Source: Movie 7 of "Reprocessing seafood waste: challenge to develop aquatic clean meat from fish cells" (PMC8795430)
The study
The authors grow a fibroblast-like cell line (deSc) from fin tissue of the thread-sail filefish Stephanolepis cirrhifer, and test how changing medium, serum and culture surface affects the cells, with no genetic manipulation.

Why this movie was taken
It is one of a series filming deSc cells under different culture conditions. If it is Movie 7, the cells are in L-15 medium with horse serum in a non-coated flask, at 25 °C without CO2. It is a single-panel transmitted-light view with no fluorescent marker; colours carry no label information. The methods give one picture every 60 s for differentiation movies, but the interval here is not confirmed. No clock is printed; the white bar's length is not stated for this movie.

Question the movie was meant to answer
How do the shape, arrangement and position of the cells change over time in this culture condition?

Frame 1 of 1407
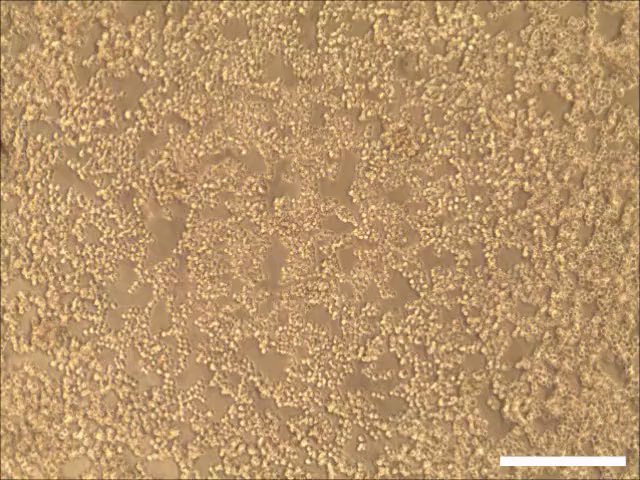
The filefish deSc cells sit as rounded, refractile beads, packed densely into chains and clusters around bare patches that take up roughly an eighth of the central field. Almost none shows the flattened, spindle-shaped body that deSc cells take in the paper's proliferation movie. The view best fits the paper's movie of deSc cells grown in multiple layers and then shrinking, rather than the horse-serum or spheroid conditions. If so, these are probably cells of a thick, already joined culture that have rounded up, although freshly seeded, stressed or dying cells can look the same and viability cannot be judged here.

A fibroblast rounds when its grip on the floor weakens and cortical actomyosin tension pulls it into a ball that bends light strongly. In a layered culture, cells also hold one another and the matrix they secrete. If floor grip fails while those links hold, tension should shorten the whole layer. If grip holds, cells should instead stay spread in place.

The patches look like bare floor, though a smooth lower cell layer could be hard to see. The chains place many cells in contact, but one frame cannot show whether they are mechanically joined.

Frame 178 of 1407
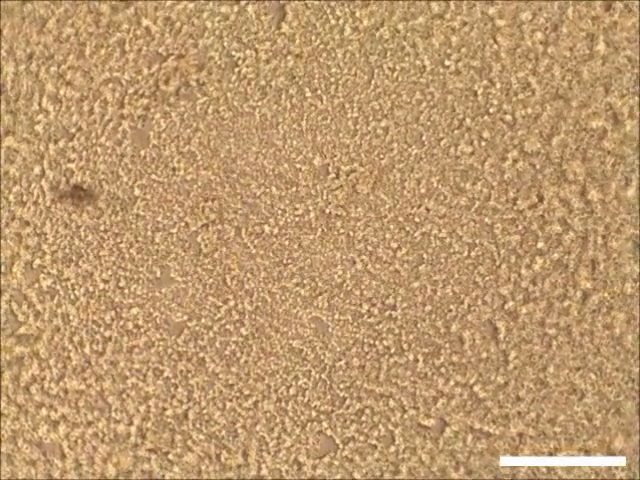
The deSc cells are shortening together as one connected layer. Landmarks across the whole field converge in proportion to their distance from the middle, by about a third in each direction, fastest at the start and then steadily slower. Such even convergence from the first frames means the cells are already mechanically linked, and the middle of the view is simply the point that stays still. Most bare patches close, and more cells enter from outside.

The layer falls to less than half its starting area, yet closing the original gaps could absorb only a small part of that. The number and size of the visible bright profiles per unit area hardly change. Cells are therefore probably being pushed out of the plane and stacked, thickening the layer, although resolution limits this count. A change in magnification would have shrunk the profiles too, so it does not explain the convergence.

The likely motor is actomyosin pulling through cell-cell contacts or shared matrix, with floor grip too weak to resist it. Passive sliding by gravity or medium flow is less likely to give such an even field, but is not excluded. No clear spindle shapes emerge.

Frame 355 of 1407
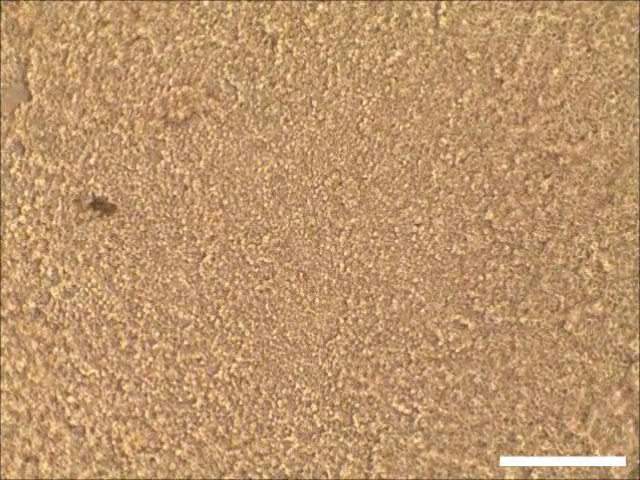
The deSc cells are still drawing together as one sheet, but more slowly, probably because crowded cells increasingly resist compression. Clumps above the centre move down and those toward the lower right move inward, while most remaining interior gaps narrow and close. The dark particle travels inward with the cells around it, quickly at first and then more slowly, so it serves as a passive tracer of the layer.

On the left margin, a bare patch enters the field and moves inward beside its bordering cells. The surrounding layer is therefore moving too, and it is not uniformly sealed. This patch could be an old gap carried inward or a tear opening under tension; its origin lies out of view.

The pattern fits cohesive, contractile cells with weak substrate grip, although passive sliding remains possible. The cells stay small and granular, with no clear spindles. The particle has sharpened, so focus or layer height has changed, and finer texture alone cannot be taken as spreading.

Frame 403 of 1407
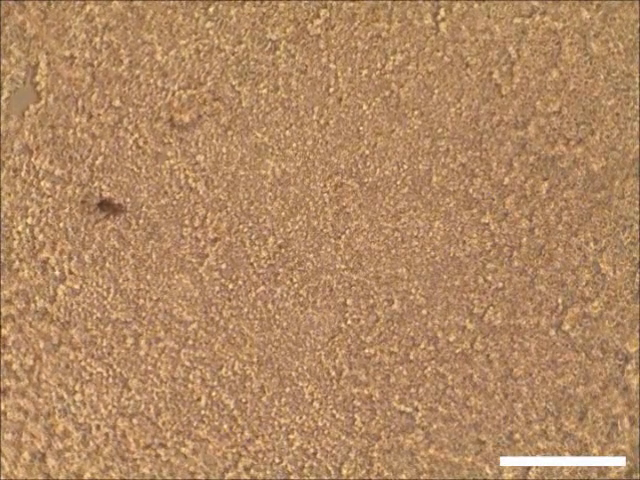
The deSc layer is still creeping inward as a coherent sheet, slowly and without an abrupt slip. The dark particle and the cell clump above it both shift toward the centre, the clump also moving downward. The layer shortens by only about 2%, but by much the same fraction in the middle as near the margins, so the centre is not a jammed block that outer cells pile against. This slow, even shortening fits contractile tension acting throughout the sheet, but does not rule out passive sliding.

The bare patch at the left margin is carried in with its neighbours, and cells now appear on its outer side. This part of the opening therefore looks like a hole within the layer rather than the culture's free edge. The cells around it do not visibly spread across the exposed floor, which fits weak substrate grip.

Along the left margin, many remaining bright, round cells give way to irregular, crowded profiles. They may be deforming as they join the layer, but a change in focus or height could contribute, and no spindle-shaped cells are resolved.

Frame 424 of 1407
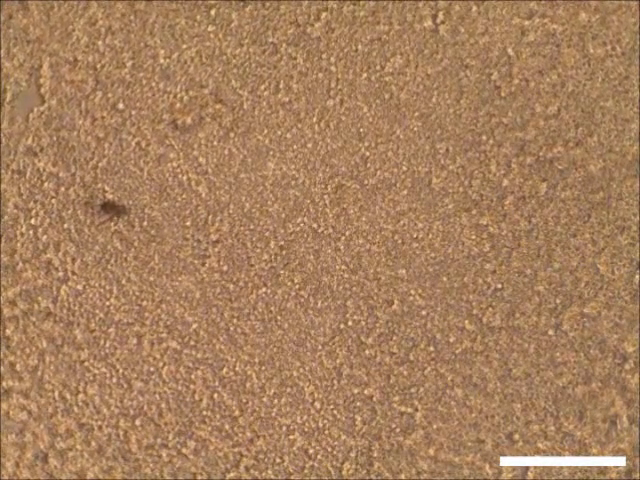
The deSc layer keeps creeping inward, but only by about a cell width or less over this interval, with no sudden slip or tear. The dark particle, the clump above it and the bare patch near the left margin all shift slightly inward and downward, still moving with their neighbours. This fits cohesive cells under sustained tension, now shortening the sheet by less than 1% and with no sign that the centre resists more than the rest, though passive sliding would also move them together.

The patch stays open and keeps much of its shape as it travels. Its bordering cells send no visible protrusions or spreading front onto the exposed floor, so the movement still looks like transport of the layer rather than migration into free space.

Toward the left and lower-left margins, cell outlines become less distinct and the texture more lumpy. Cells may be crowding into a thicker, uneven layer there, but softer focus across the field, including the particle, prevents a firm reading of cell shape or height.

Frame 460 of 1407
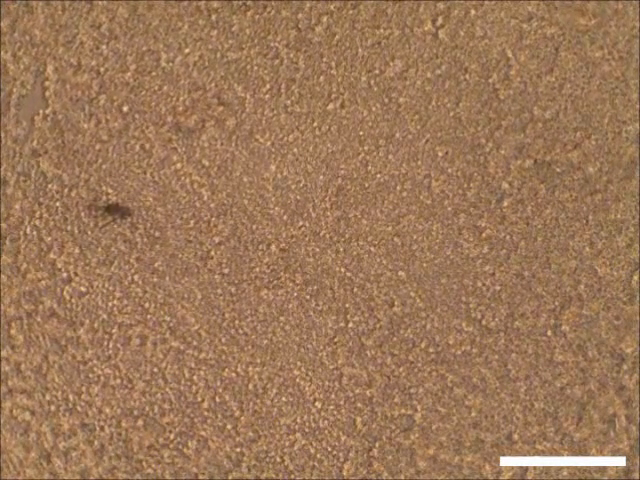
The deSc layer is still contracting slowly, without slipping or tearing. The dark particle on the left moves inward by roughly half a cell width, mostly sideways, while a small cleft near the upper margin moves mainly downward. These different directions argue against simple stage drift or one-way medium flow. They fit cells pulling on one another through actomyosin, though passive settling toward a low point could also converge. The layer shortens by only about 1%, evenly across the view.

The clump above the particle loses its contrast with its surroundings, and the dark gap along its lower edge fades. Its cells are probably being pressed into the neighbouring layer, closing small leftover spaces, although a slight focus change could soften the same relief.

The bare patch at the left travels inward and remains open. Its bordering cells show no clear protrusions, and no spindle shapes emerge, so cohesion still appears to outweigh spreading on the flask floor.

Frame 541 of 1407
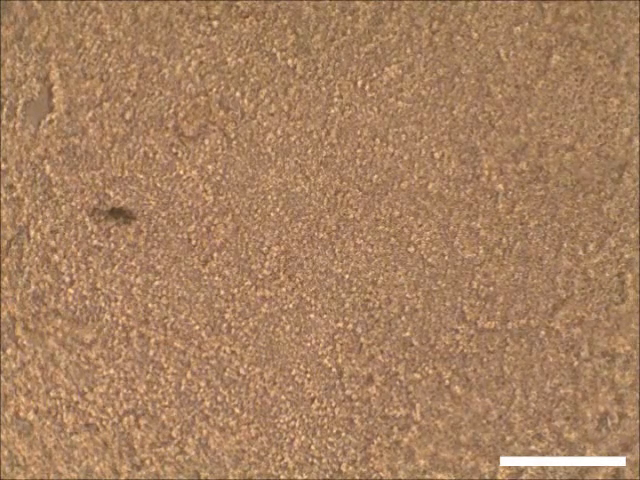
The deSc layer contracts at its slowest pace so far, about 2% over this interval, and it does so evenly. The bare patch near the left margin and the dark particle each move inward and downward by about a cell width, and landmarks farther from the still point move more only in proportion to their distance. This is what a sheet shortening everywhere should show. It gives no evidence of outer cells being pressed against a jammed core. The slowing could mean weaker tension, stiffer tissue or more drag from the floor.

The small cleft near the upper margin fades until it is hard to distinguish, probably squeezed shut. Toward the lower right, a faint seam appears among the crowded cells. It may be an early buckle or a boundary between groups, but its straight, level part could be a compression artefact, and its height cannot be read.

Narrow dark slits also become visible near both side margins, either carried in or opening under tension. The bare patch persists with a sharper inner rim, and its bordering cells still show no spreading front or spindle shapes.

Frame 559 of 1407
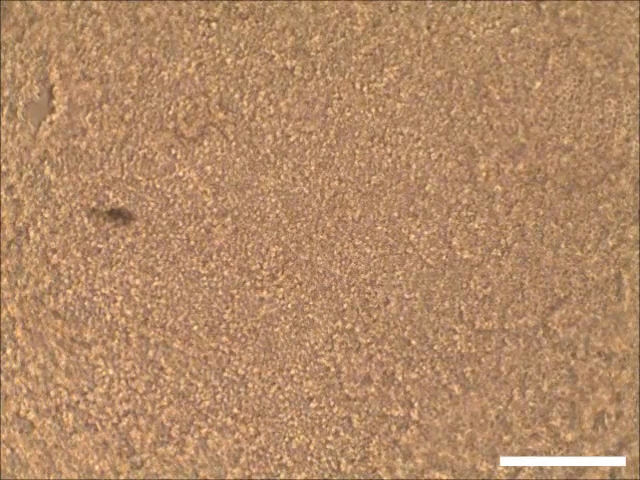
The deSc layer keeps contracting at about the same slow pace as just before, so this short interval holds too little movement to see easily rather than a standstill. The dark particle and the bare patch near the left margin shift by only a fraction of a cell width, yet the field as a whole still shortens by about half a percent, evenly across the view. Cells are therefore still pulling, and tension has not been fully balanced by crowding or floor grip.

The patch neither clearly closes nor tears wider, and its bordering cells send no visible protrusions onto the exposed floor. If the layer is under tension, its cell-cell contacts are holding around this opening, and there is still no sign of spreading or spindle-shaped cells.

The seam toward the lower right does not lengthen or deepen, and it becomes fainter. It gives no support yet to buckling of the layer.

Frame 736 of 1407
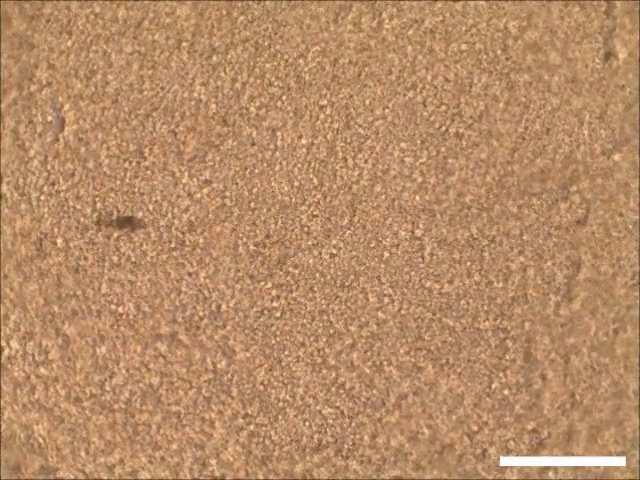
The deSc layer speeds up its contraction. Its shortening rate rises steadily to more than three times the pace at the start of the interval, giving about 10% in all, almost equally in the middle and near the margins. Slowing was therefore not a jam or a final balance. Cells may be building more tension, or floor attachments may be giving way as an edge outside the view loosens; the movie cannot separate these.

The bare patch near the left margin travels inward and downward and narrows progressively, losing about a third of its area early and two thirds before the last third of the interval, until a small remnant is left. Its rim is probably being squeezed together, as no protrusions or spreading cells are seen crossing the floor. The dark particle also moves inward and downward, by less because it lies nearer the still point.

On the opposite side, a lumpy, indistinct band gradually moves in from the margin, and dark clefts sharpen along its inner edge. These cells probably lie at a different height from the crisp interior, as if the layer were thickening, buckling or lifting as it is drawn in. The layer's height cannot be measured here. Still no spindle-shaped cells emerge.

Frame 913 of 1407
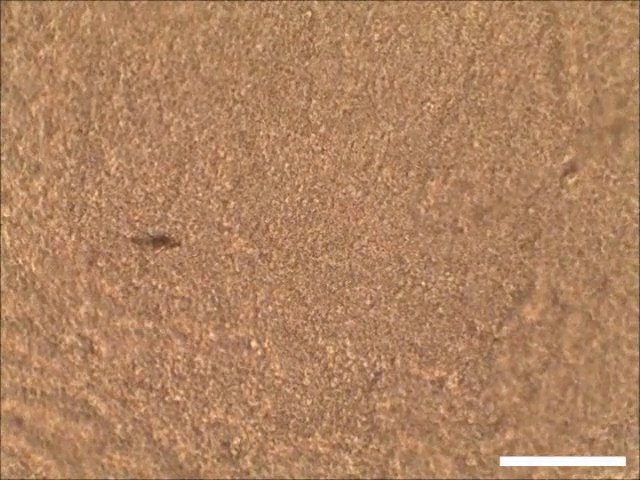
The deSc layer contracts faster than at any time since the early convergence, shortening by about 17%, and now appears to be buckling. Near the lower-left corner, several roughly parallel ridges emerge and persist, running across the direction of inward movement as compression folds would. Separate, poorly attached cells would more likely heap up than form repeated ridges, so the folds strengthen the case for a cohesive sheet with weak substrate grip. Actomyosin tension probably drives the shortening, although passive squeezing could also wrinkle a cohesive sheet.

The layer converges from both sides. The dark particle moves inward by several cell widths and down by about half that, slowing a little, while the upper cleft and lumpy band on the opposite side move in to meet it. The contraction rate peaks in the first half and then eases only slightly. The bare remnant near the left margin narrows and disappears, probably pressed shut, as no cells visibly spread across it. The texture of the interior loses contrast but does not become measurably finer, so the lost area probably goes into stacking or folding rather than into narrower cells. No spindle-shaped cells are resolved.

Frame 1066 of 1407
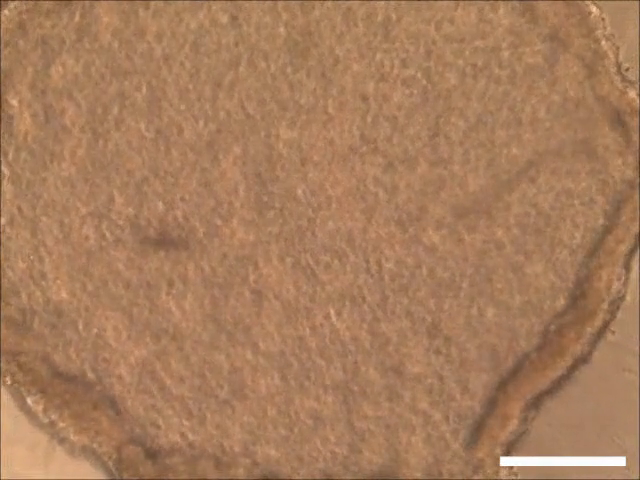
The deSc layer is pulling its own free margin off the floor and condensing into a compact sheet. Its edge first appears at both lower corners and creeps inward. Late in the interval the lower-right edge draws in abruptly, and the whole visible interior lurches with it, away from that edge, by about two cell widths before starting back. Attachments on the lower right have probably given way, letting tension still anchored on the far side drag the sheet across. A knock to the stage could shift the field too, but would not make this edge retract farther than the tissue behind it.

The exposed floor is nearly free of cells, so cohesion is beating substrate grip. Dense mouse fibroblast sheets likewise peel from their edges, stall where cells stay pinned, leave few cells behind and can roll at a side (PMC13274700).

The margin becomes a thick, dark-bordered band, probably a rolled or folded rim. The lower-left ridges lay just inside it, so they may have been early edge folding. The dark particle is carried outward and back by the lurch, ending near where it began, and blurs with the interior cells. The sheet may be lifting or thickening, though a focus change is possible. No cells visibly spread from the rim.

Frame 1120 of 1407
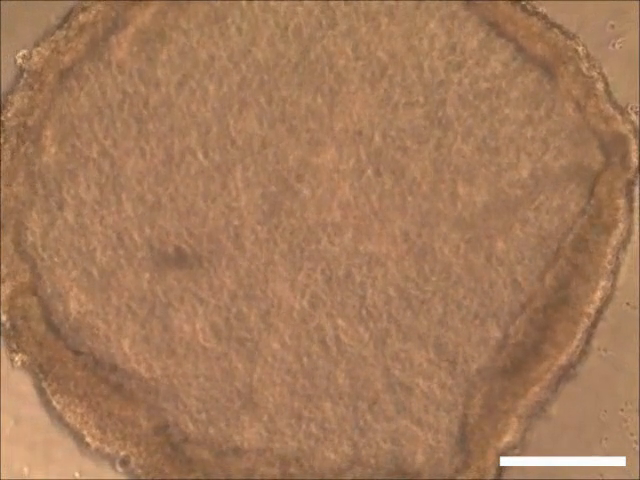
The deSc sheet is rounding up into a compact disc bordered by a thickened rim, and early in the interval the whole sheet slides. Its interior and dark particle shift down and toward the lower right by about three cell widths, briefly as fast as the earlier lurch but in the opposite direction, while small bodies on the floor beside it stay put. The upper-left margin comes into view already banded at the same time. Attachments on that side have probably released, letting the tension swing the sheet back. The movement then slows while the sheet keeps shortening.

The upper-right margin draws well inward, but the lower corners shift only a little, because the slide toward them offsets their retraction.

The rim widens, especially at the lower left and right, mainly because its inner boundary moves into the sheet. More of the layer is probably being folded or rolled into it, leaving more cells in the light path, although cells crowding at the edge could also thicken it. Contractile tension would favour this smoother, rounder outline. At the right, a notch persists where two rim segments meet, perhaps where separately curling edges joined.

Only scattered small round bodies, perhaps shed cells or debris, lie on the exposed floor, and no cells visibly spread from the rim. Interior cell shape stays unreadable.

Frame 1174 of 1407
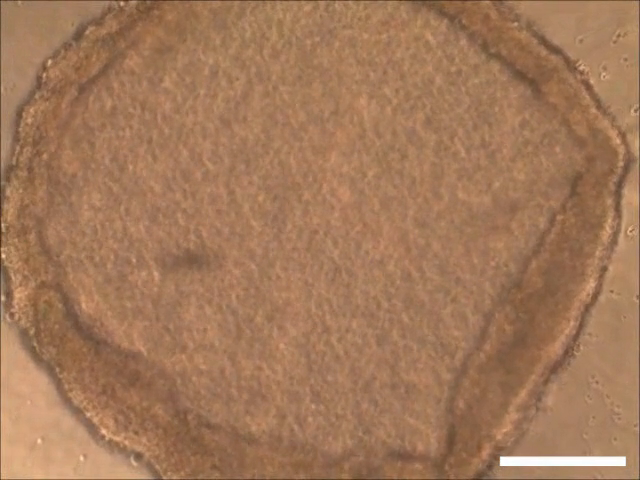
The deSc sheet continues to retract slowly and steadily, and its thickened rim now forms a nearly complete ring. The left margin moves inward by a few cell widths and the right margin by less. On both right flanks, the rim's inner boundary advances farther than its outer edge, so more of the sheet is probably being folded or crowded into it under actomyosin tension.

The notch at the right is filled in, leaving a blunt corner where the two rim segments now look continuous. The lower-left segment still ends in a distinct rounded lobe, which fits separately curling edges that are only partly merged.

A banded boundary now runs clearly across the bottom too. The particle moves inward by about two cell widths with almost no downward shift, so the earlier slide has ended, and it stays blurred. Outside, small round bodies shift independently, probably as loose cells or debris, while the sheet draws in from both sides; flow alone is an unlikely cause. No cells visibly spread from the rim.

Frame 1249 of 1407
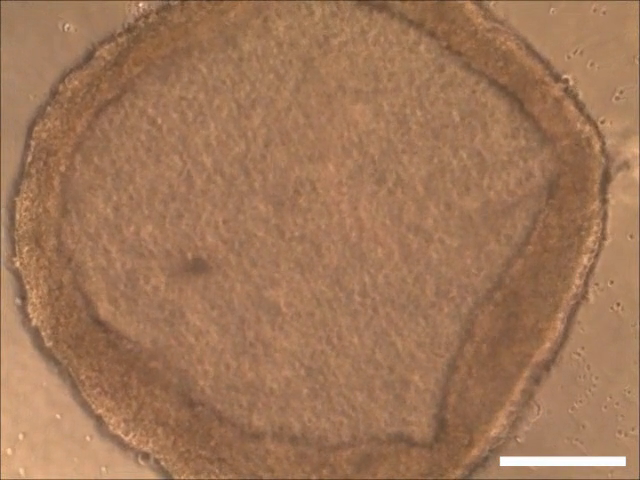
The deSc sheet keeps shrinking steadily into a smoother disc, and its separately curled edges are now joining into one rim. The rounded lobe at the lower left loses its outline about midway through the interval and merges with the left band, supporting the earlier idea of partly merged folds. Cell-cell adhesion is probably sealing the touching surfaces while actomyosin tension straightens the join, though pressing together alone could hide the boundary.

Both sides draw in, the right corner farther than the left margin, reversing the last interval's asymmetry. The inner boundary advances too, including upward along the bottom, and the upper-right band widens, so more of the thin interior is probably being folded or crowded into the rim. The tracer particle creeps inward and slightly down, sharpening a little, so height or focus has shifted.

A blurred strand comes into view beside the right corner. It may be a tether or trailing matrix, but it could be debris. No cells visibly spread outward.

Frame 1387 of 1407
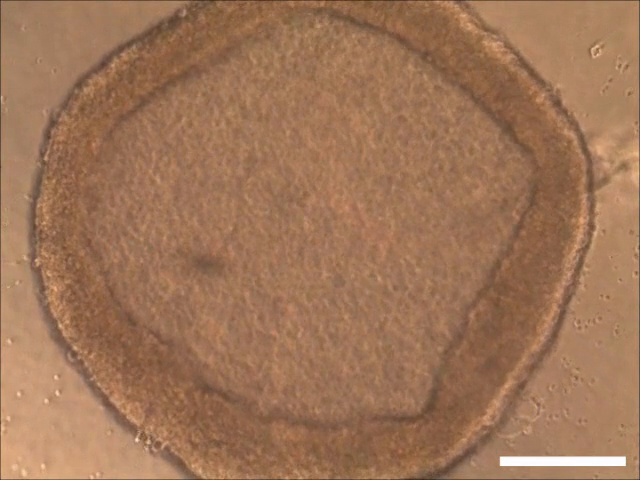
The deSc sheet is still condensing slowly, drawing more of its thin interior toward a broad, continuous rim. The left margin leads early, then stalls, while the right corner and bottom boundary move in mainly later. The tracer particle first moves inward and slightly down, then back up with the bottom boundary. The whole sheet therefore probably also shifts a little on the floor, as a loosely anchored tissue would when its tension is uneven, though small stage or medium movements could add to this.

The rim's inner boundary becomes sharper and straighter at the upper left, giving the interior a polygonal outline inside a rounder margin. These straight sides may be folds pulled taut by actomyosin. At the lower left, the boundary still has an offset break, so the merging I described there is incomplete on the inner side.

The strand at the right stays next to the retreating corner and more of it is exposed, favouring a tether or trailing matrix over loose debris. No cells visibly spread outward.

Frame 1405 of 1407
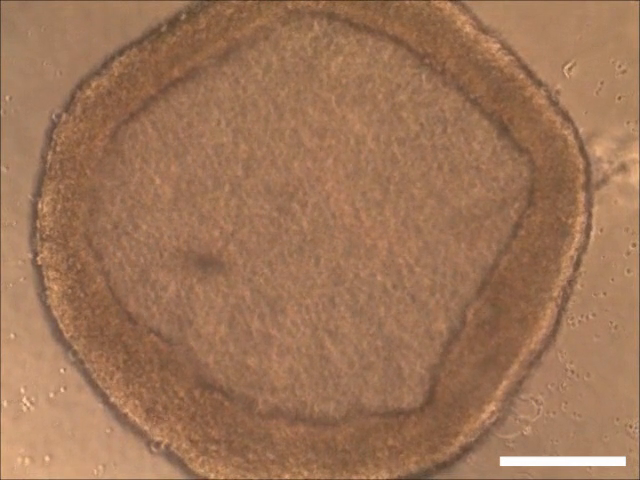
The deSc sheet shrinks only marginally over this short interval, more slowly than just before. Resistance of the crowded, folded tissue may be starting to balance its contractile tension, but so few frames cannot separate a final balance from a pause. The outer margin draws in only slightly and the tracer particle holds its place. The small remaining change is internal: the rim's inner boundary creeps inward at the right corner and along the bottom, and its sharp lower-right corner becomes blunter. A little more of the thin interior is probably being folded or crowded into the rim, while tension rounds off that fold.

Outside, an angular body drifts steadily toward the upper-right margin and small round bodies gather near the lower left, while the strand stays put. These are probably loose cells or debris carried by the medium, so their approach does not show that the sheet recruits cells.

Near the movie's end, the culture is a cohesive, thick-rimmed disc, with no visible spreading from its margin. This supports cell-cell cohesion outweighing floor grip, but cannot show whether the cells are viable or differentiating.

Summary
The filefish deSc cells begin as rounded beads around bare patches (frame 1) but already move as one connected layer. By frame 178 the field has shortened by about a third in each direction and most gaps have closed. Contraction slows to its minimum around frames 480–540, then speeds up about fourfold by frame 800 and stays fast until a free margin enters view. Shortening is nearly even across the field throughout, with no jammed core. By frame 913 the layer spans about 40% of its starting length, and ridges appear at the lower left.

Between frames 913 and 1066 a free margin appears and its lower-right part retracts abruptly, with the whole sheet lurching away from it and then swinging back (about 1021–1090). The sheet rounds into a disc (frame 1120) whose thick rim widens inward, and shrinkage slows toward frame 1405. At the unconfirmed rate of one frame per minute, this would span about 23 hours.

The likely mechanism is tension carried through cell-cell contacts or matrix, overcoming weak floor grip. In detached keratinocyte sheets, blocking myosin reduces shrinkage (PMC3599259), but peeling mouse fibroblast sheets contract despite drugs that alter cytoskeletal remodelling (PMC13274700), so stored passive tension may contribute.

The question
The movie answers this partly. Arrangement and position are clear: clusters with gaps become a closed layer (1–178), which contracts evenly (178–913), peels (913–1090) and becomes a thick-rimmed disc (1120–1405). Cell shape is answered poorly. Individual outlines are soon hidden, and no clear spindles or outward spreading were seen, whereas the paper's proliferation movie shows deSc cells becoming spindle-shaped.

The view does not match the paper's spheroid or horse-serum movies and best fits the one captioned as shrinking, multilayered deSc cells. The stated 1 cm bar would make each bead about half a millimetre, too large for a single cell, so distances are given in cell widths. The movie cannot show which condition starts the shrinkage. Viability and differentiation are untested.

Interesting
1. Contraction slows and then accelerates about fourfold (480–800), so crowding did not stop it. Tension may rise, or attachments outside the view may fail. Illumination dims and recovers over roughly the same period, so a change in the surroundings is possible, although slowing began first. Confidence is high for the rates and low for the cause. Blebbistatin, traction-force imaging and a wider view with logged temperature would separate these.

2. The sheet lurches one way as the lower-right edge retracts, then back as the upper-left edge appears (1021–1090). Anchors may fail in turn on opposite sides. Floor debris stays still during the fastest return, so a stage shift does not explain that part; confidence is moderate. Cutting single anchors, or imaging adhesions with paxillin, would test this.

3. The layer loses most of its area while visible cell density hardly changes, and the rim later widens inward (1–1405). Cells probably stack and fold rather than narrow. Confidence is moderate, as single cells are barely resolved. Confocal sections with nuclear, actin and collagen labels would show the layers and what binds them.

